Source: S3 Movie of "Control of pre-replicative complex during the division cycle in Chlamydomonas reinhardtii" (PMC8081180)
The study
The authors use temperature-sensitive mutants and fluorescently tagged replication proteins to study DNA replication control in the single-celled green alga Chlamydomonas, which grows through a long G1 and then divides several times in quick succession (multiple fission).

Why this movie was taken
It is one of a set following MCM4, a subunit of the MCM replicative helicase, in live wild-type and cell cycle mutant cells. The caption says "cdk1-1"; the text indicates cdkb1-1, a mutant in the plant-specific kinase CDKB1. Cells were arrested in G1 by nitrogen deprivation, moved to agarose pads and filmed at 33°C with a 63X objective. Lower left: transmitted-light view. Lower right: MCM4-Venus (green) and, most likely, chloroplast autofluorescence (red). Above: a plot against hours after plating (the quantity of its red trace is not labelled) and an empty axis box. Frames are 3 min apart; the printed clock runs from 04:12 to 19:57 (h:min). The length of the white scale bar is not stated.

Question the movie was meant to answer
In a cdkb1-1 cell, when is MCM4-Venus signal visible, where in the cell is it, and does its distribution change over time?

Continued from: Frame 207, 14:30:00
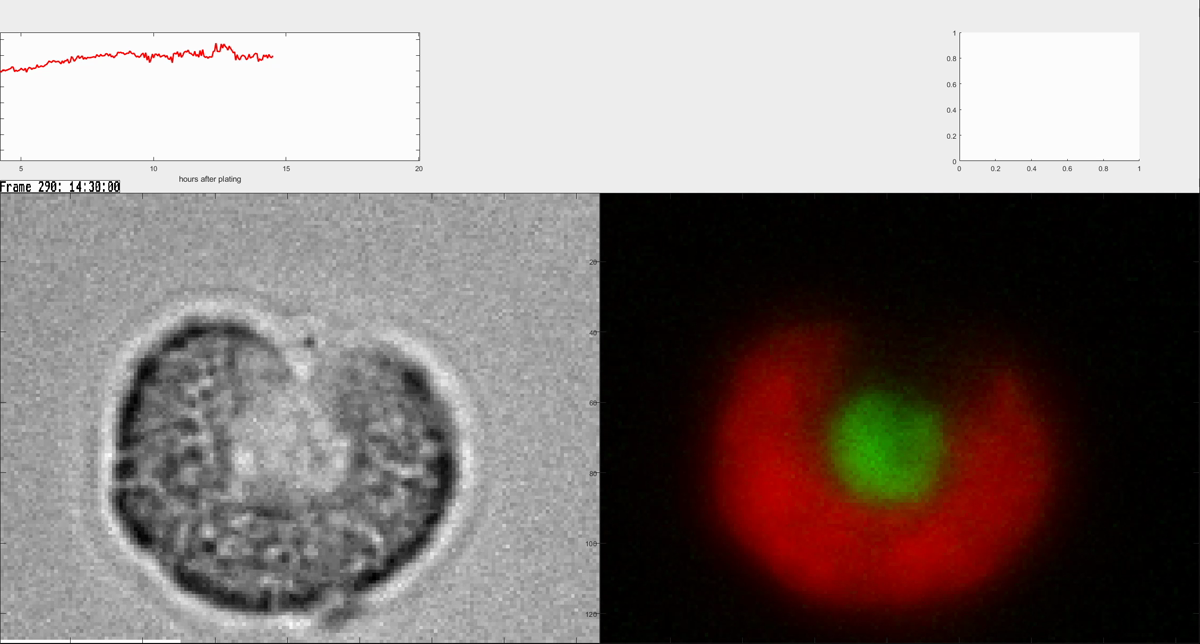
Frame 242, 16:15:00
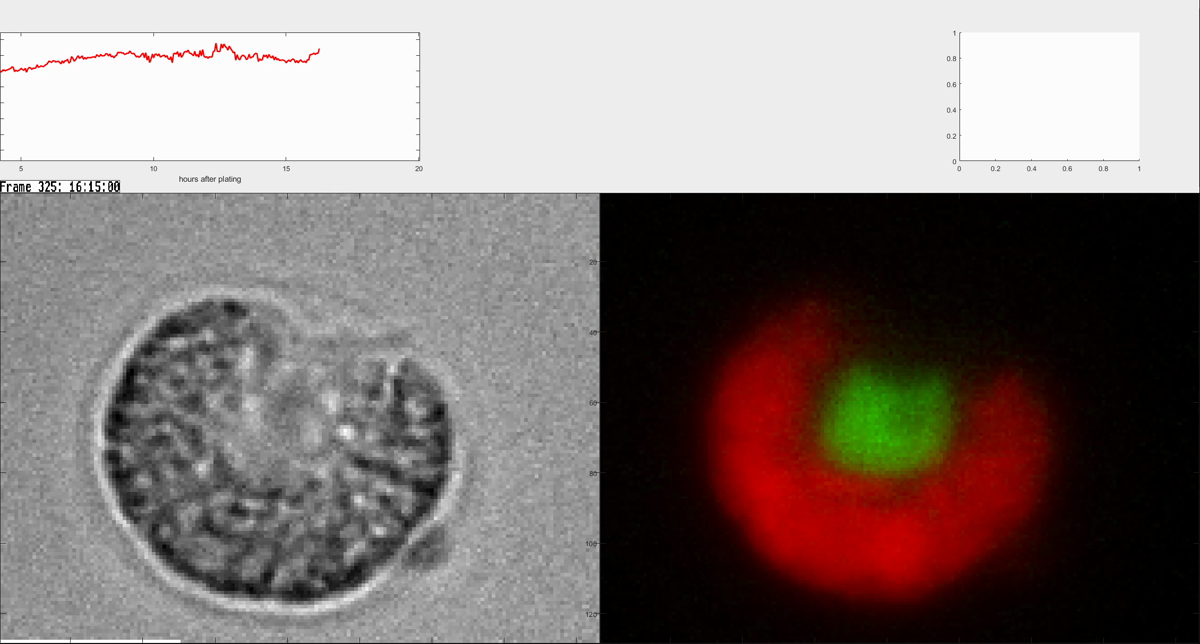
The cell now relaxes its apical furrow, after about an hour in which it stays cleft without cutting through. The cleft remains deep between its two lobes until about 15:24, then becomes shallow. By 16:15 pale, chloroplast-poor cytoplasm, or perhaps only a wall or membrane, spans much of the gap. This fits another furrow retreating without mitosis, although a focus or tilt change by 15:57 could hide part of it. The trace turns upward with the chloroplast's summed autofluorescence, not with a larger cell, so more chloroplast probably comes into view. The small basal body stays against the cell surface, shifts toward the flank, and shows faint chloroplast autofluorescence at 14:57 and again at 16:03, when the focal plane shifts. It is probably an extruded fragment of the cell; it holds no MCM4 and so is no nucleated daughter.

The nucleus stops gaining MCM4: the total signal climbs until about 15:00 to 15:30 and then levels off, which could mean that synthesis has ended or is balanced by loss and bleaching. It stays nuclear at every sampled moment. A nucleolus-like ring is clear at 15:24 and 15:39, again fitting an interphase-like state. By 16:15 the patch is broader and indented on its apical side; a nucleolus at the nuclear edge, deformation by the cortex or microtubules, or tilting could explain this, but two separate nuclei are not visible.

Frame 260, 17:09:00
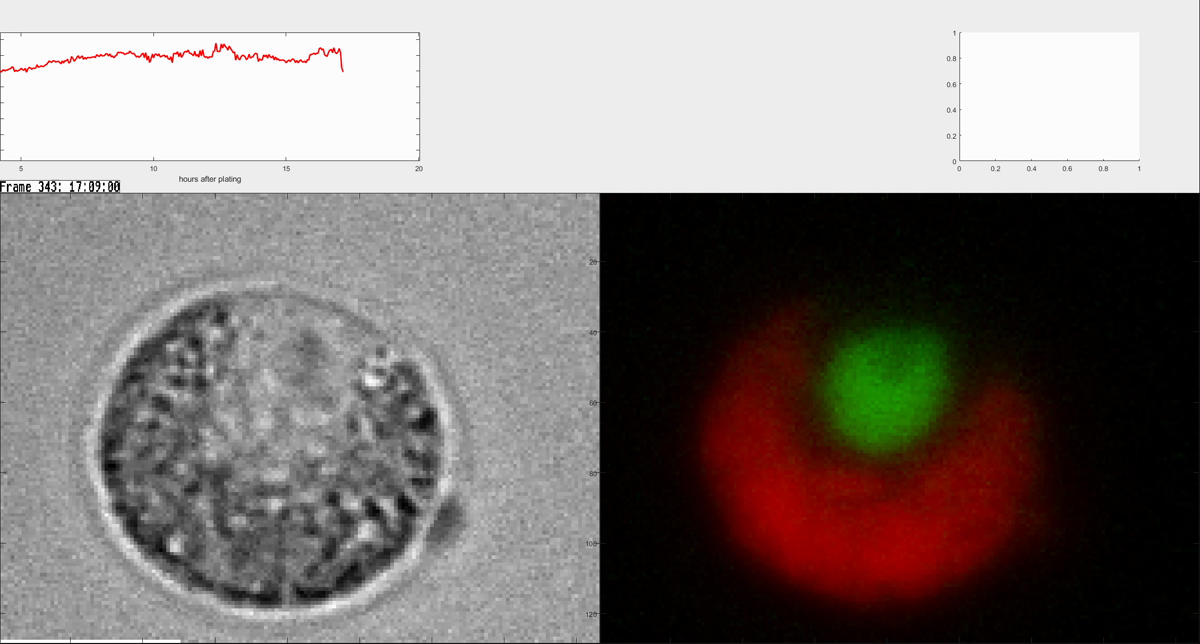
The cell gives up its apical furrow and rounds up, and its single nucleus moves into the space left behind. The relaxation is uneven: the furrow shallows by 16:33, is deep again at 16:42, then shallows once more. The last step is abrupt: a notch is still present at 17:03, and by 17:06 a smooth, curved edge encloses pale cytoplasm between the former lobes, with the nucleus shifted apically in the same step. This again fits cleavage that cannot be completed without mitosis. Chloroplast autofluorescence falls by about a quarter across these frames, and the trace, which follows it, drops too. A sudden turn or focus change would explain all of this together; a release of tension with slight swelling is possible, but the outline enlarges only a little.

MCM4-Venus stays nuclear at every sampled moment, suggesting the nuclear envelope still holds. One sampled frame, 16:30, shows half the usual signal, but background outside the cell halves with it and the patch keeps its shape, so this is an exposure fault and not dispersal. At the final step the patch broadens while its total stays constant, as a flattened or differently viewed nucleus would. A dimmer region matches the transmitted-light ring repeatedly from 16:33 to 17:00, so the indentation at 16:15 was probably a nucleolus at the nuclear edge rather than nuclear division.

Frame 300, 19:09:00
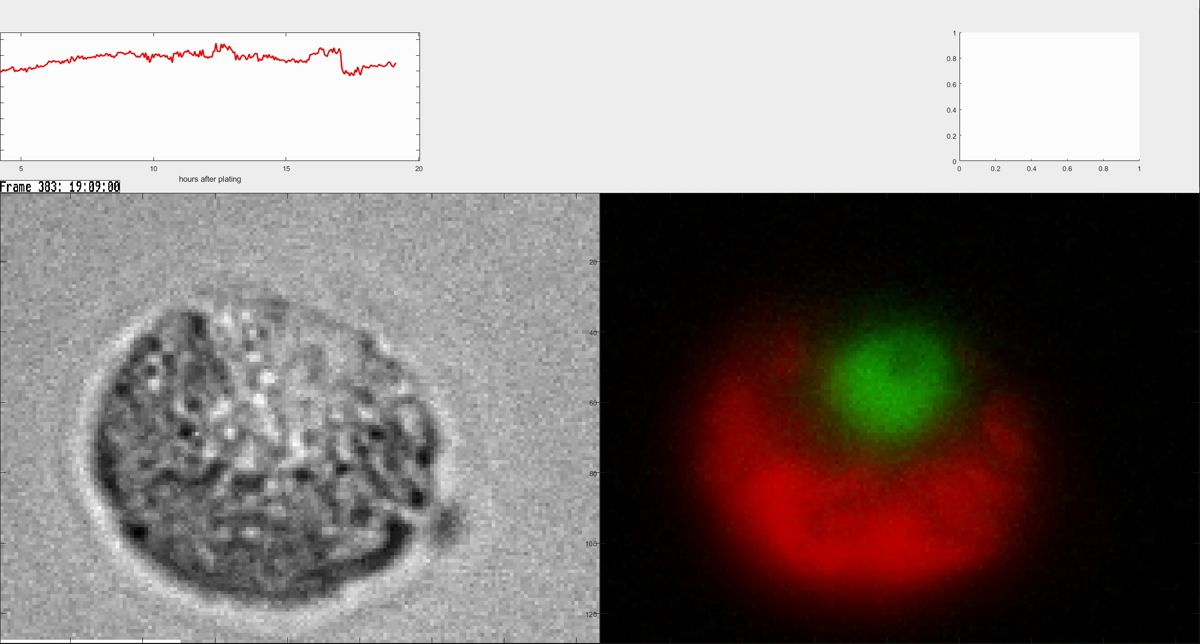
The cell starts another furrow, now on its flank, and again fails to divide. A small groove is present at the external body by about 17:21 and an open notch beside it by 17:30. By 17:42 to 17:48 the groove runs obliquely inward, partly marking off a lateral lobe; it then becomes less distinct, but the notch persists to 19:09. This fits continued furrow activity without mitosis, though wrinkling of a stressed cell is possible. The body stays at the notch's mouth, as at the basal notch at 14:21, and shows clear chloroplast autofluorescence when the focal plane shifts at 18:30, so it is probably material extruded from the cell and still attached.

The cell neither bursts nor keeps swelling, and chloroplast autofluorescence partly recovers at the base, with the trace following it, weakening the idea of a failing cell.

MCM4-Venus remains in one rounded nucleus near the apical end at every sampled moment, its total steady. An off-centre dim spot matches a transmitted-light ring, most clearly at 18:30 and 18:48, again suggesting a nucleolus and no completed mitosis.

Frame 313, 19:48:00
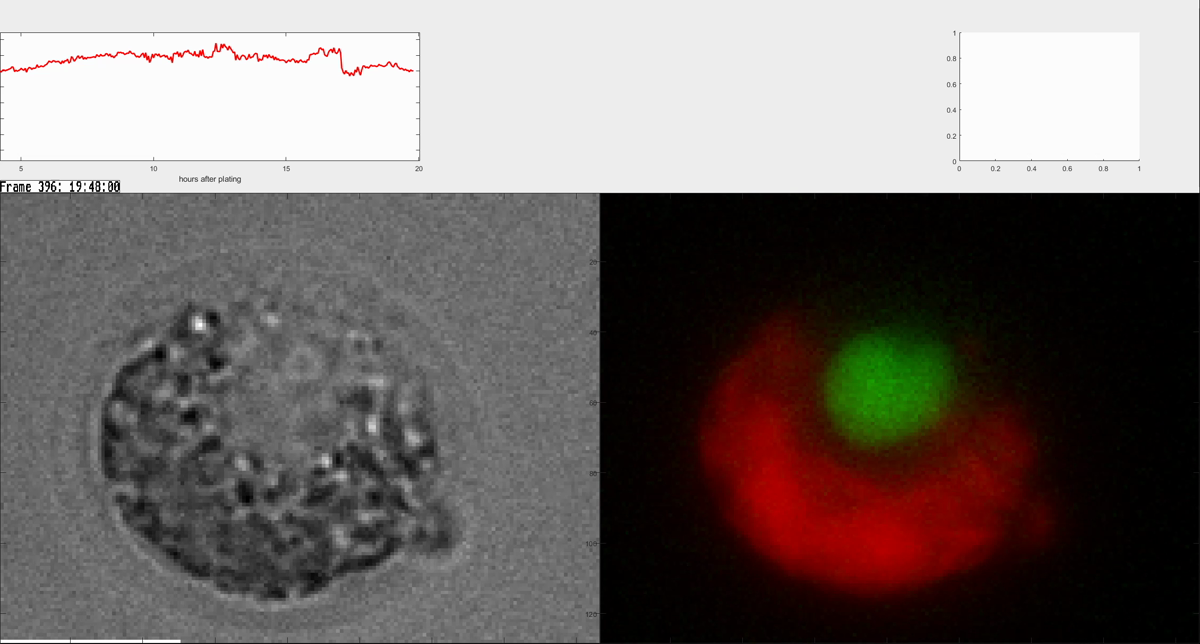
The cell pushes more material out through its flank notch while keeping a single, undivided nucleus. The small external body enlarges, mostly by about 19:21 to 19:30, and by 19:48 it meets the cell with little visible gap and carries faint chloroplast autofluorescence, as it did at 18:30. It is therefore probably attached and contains some chloroplast, perhaps squeezed out by the stalled furrow or a local weakness in the wall. The duller transmitted-light image and a focus shift at 19:48 bring this signal out and could also hide a gap. Without MCM4-Venus it is no nucleated daughter.

MCM4-Venus stays in one rounded nucleus at every sampled moment, with a dim spot matching a nucleolus-like ring at 19:15; the ring is visible again at 19:48. From its faint beginnings near 05:10 to 06:12, MCM4 thus accumulates, levels off from about 15:30 and persists in the nucleus, with no sampled dispersal. This fits failed mitosis despite repeated furrowing, but cannot show whether DNA was replicated.

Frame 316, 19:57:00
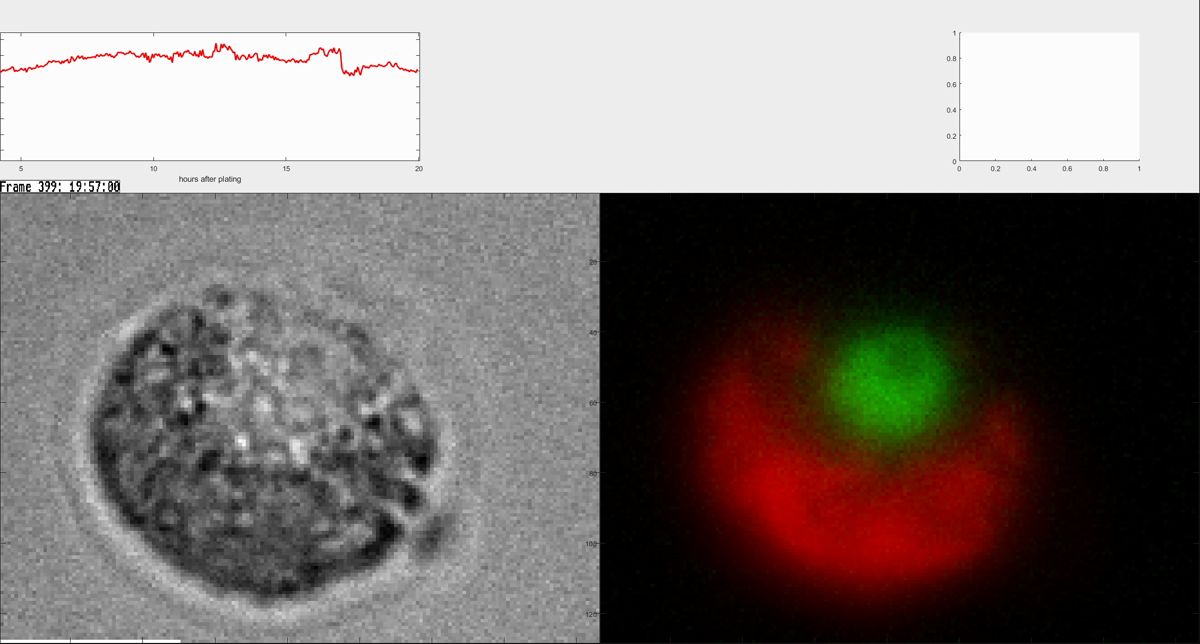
The cell ends the movie undivided, with one nucleus that still holds MCM4 and an unfinished flank furrow. Over these nine minutes the focal plane shifts, so most of the change in texture is probably not biological. The flank notch stays open, and from 19:54 a second short slit beside it marks off a tiny lobe; this could be further abortive furrowing or surface wrinkling newly in focus.

From 19:51 a bright gap separates the external body from the cell, and its faint autofluorescence is no longer clear by 19:57. That loss follows the focus shift, so it does not count against some chloroplast content; whether the body is still attached remains uncertain.

MCM4-Venus keeps its rounded nuclear patch. By 19:54 to 19:57 a dim spot lies toward its apical side, matching a transmitted-light ring at 19:57, again probably a nucleolus. About 14 hours after its weak patch first formed, MCM4 therefore remains nuclear, consistent with failure to complete mitosis without CDKB1 function. A cell lacking CYCB1, in a companion movie, likewise keeps MCM4 in one nucleus while its surface indents, so the behaviour is not peculiar to this cell. Whether that MCM4 is chromatin-bound cannot be told here.

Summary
Chlamydomonas grows through G1, then normally alternates DNA replication and mitosis, cleaving after each round. MCM4 belongs to the helicase loaded at origins before replication. This cdkb1-1 cell grew from 04:12, rounded by about 09:00, and enlarged further until about 13:00. A faint MCM4-Venus haze rose in the nuclear position from about 05:10, was a weak patch by 06:12, plain by 07:12 and distinct by 08:12. It increased until about 15:00 to 15:30, probably through new synthesis and nuclear import, then levelled off.

From 09:36 the cell folded inward apically, probably starting a cleavage furrow. Notches then formed, deepened and retreated: a second apical one by 11:57, a bud-like lobe at 13:15 that was later taken back, a brief basal notch near 14:15–14:21 that left a small extruded, chloroplast-containing body, and a flank notch by 17:30. None visibly completed division. The apical cleft closed abruptly between 17:03 and 17:06, as the nucleus shifted to the apical end.

One nucleus kept its MCM4 to 19:57. Cleavage activity therefore probably began without the CDKB1-dependent completion of mitosis, although neither DNA nor spindle was labelled. The plotted trace follows summed chloroplast autofluorescence, not MCM4.

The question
The movie answers this clearly for visible signal and broad location, and partly for dynamics. MCM4-Venus is not distinguishable at 04:12, detectable as a weak patch by about 06:12, obvious from about 07:12, and present at every later sampled moment through 19:57. It occupies one patch in the chloroplast cup, very probably the nucleus (10:15, 17:09, 19:57). The patch brightens, enlarges, changes shape and shifts apically, but never visibly splits or spreads through the cell. A dim region appears within it, as at 13:15 and 19:57. A single half-bright frame at 16:30 is an exposure fault.

In the companion wild-type movie, also sampled every 3 min, concentrated nuclear MCM4 is visibly lost for a moment as nuclei divide, so its absence here supports failed mitosis. A companion cycb-5 cell behaves much like this one. Without a nuclear marker, and with one cell per genotype, neither chromatin loading nor a specific CDKB1 effect can be shown.

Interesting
First, furrow-like notches appear at several sites and regress around an undivided nucleus (10:15, 13:15, 17:09). Cleavage initiation may be uncoupled from mitosis, with stable furrows needing a signal from nuclear division; loss of the CDKB1 partner CYCB1 also gives an aberrant partial furrow (PMC9448001). Confidence is moderate, since turning or blebbing could contribute. Imaging tubulin, a plasma membrane marker and a nuclear envelope marker in 3D would test this.

Second, total nuclear MCM4 rises more than threefold between 10:15 and 15:30 and then plateaus, and the patch is roughly a quarter to a third wider at 17:09 and 19:57 than at 10:15. The nucleus may enlarge through continued import, with or without extra DNA synthesis. Confidence is moderate for enlargement, low for cause, since bleaching could hide later synthesis. Volume imaging, quantitative DNA staining and EdU labelling, plus salt extraction to measure chromatin-bound MCM4, would separate these.

Third, MCM4 is reduced where transmitted light repeatedly shows a ring, probably a nucleolus. Its recurrence during furrowing suggests an interphase-like nucleus, or failure to disassemble or rapid reassembly of the nucleolus. Confidence is moderate. A fibrillarin marker with mitotic markers and faster imaging would test it.

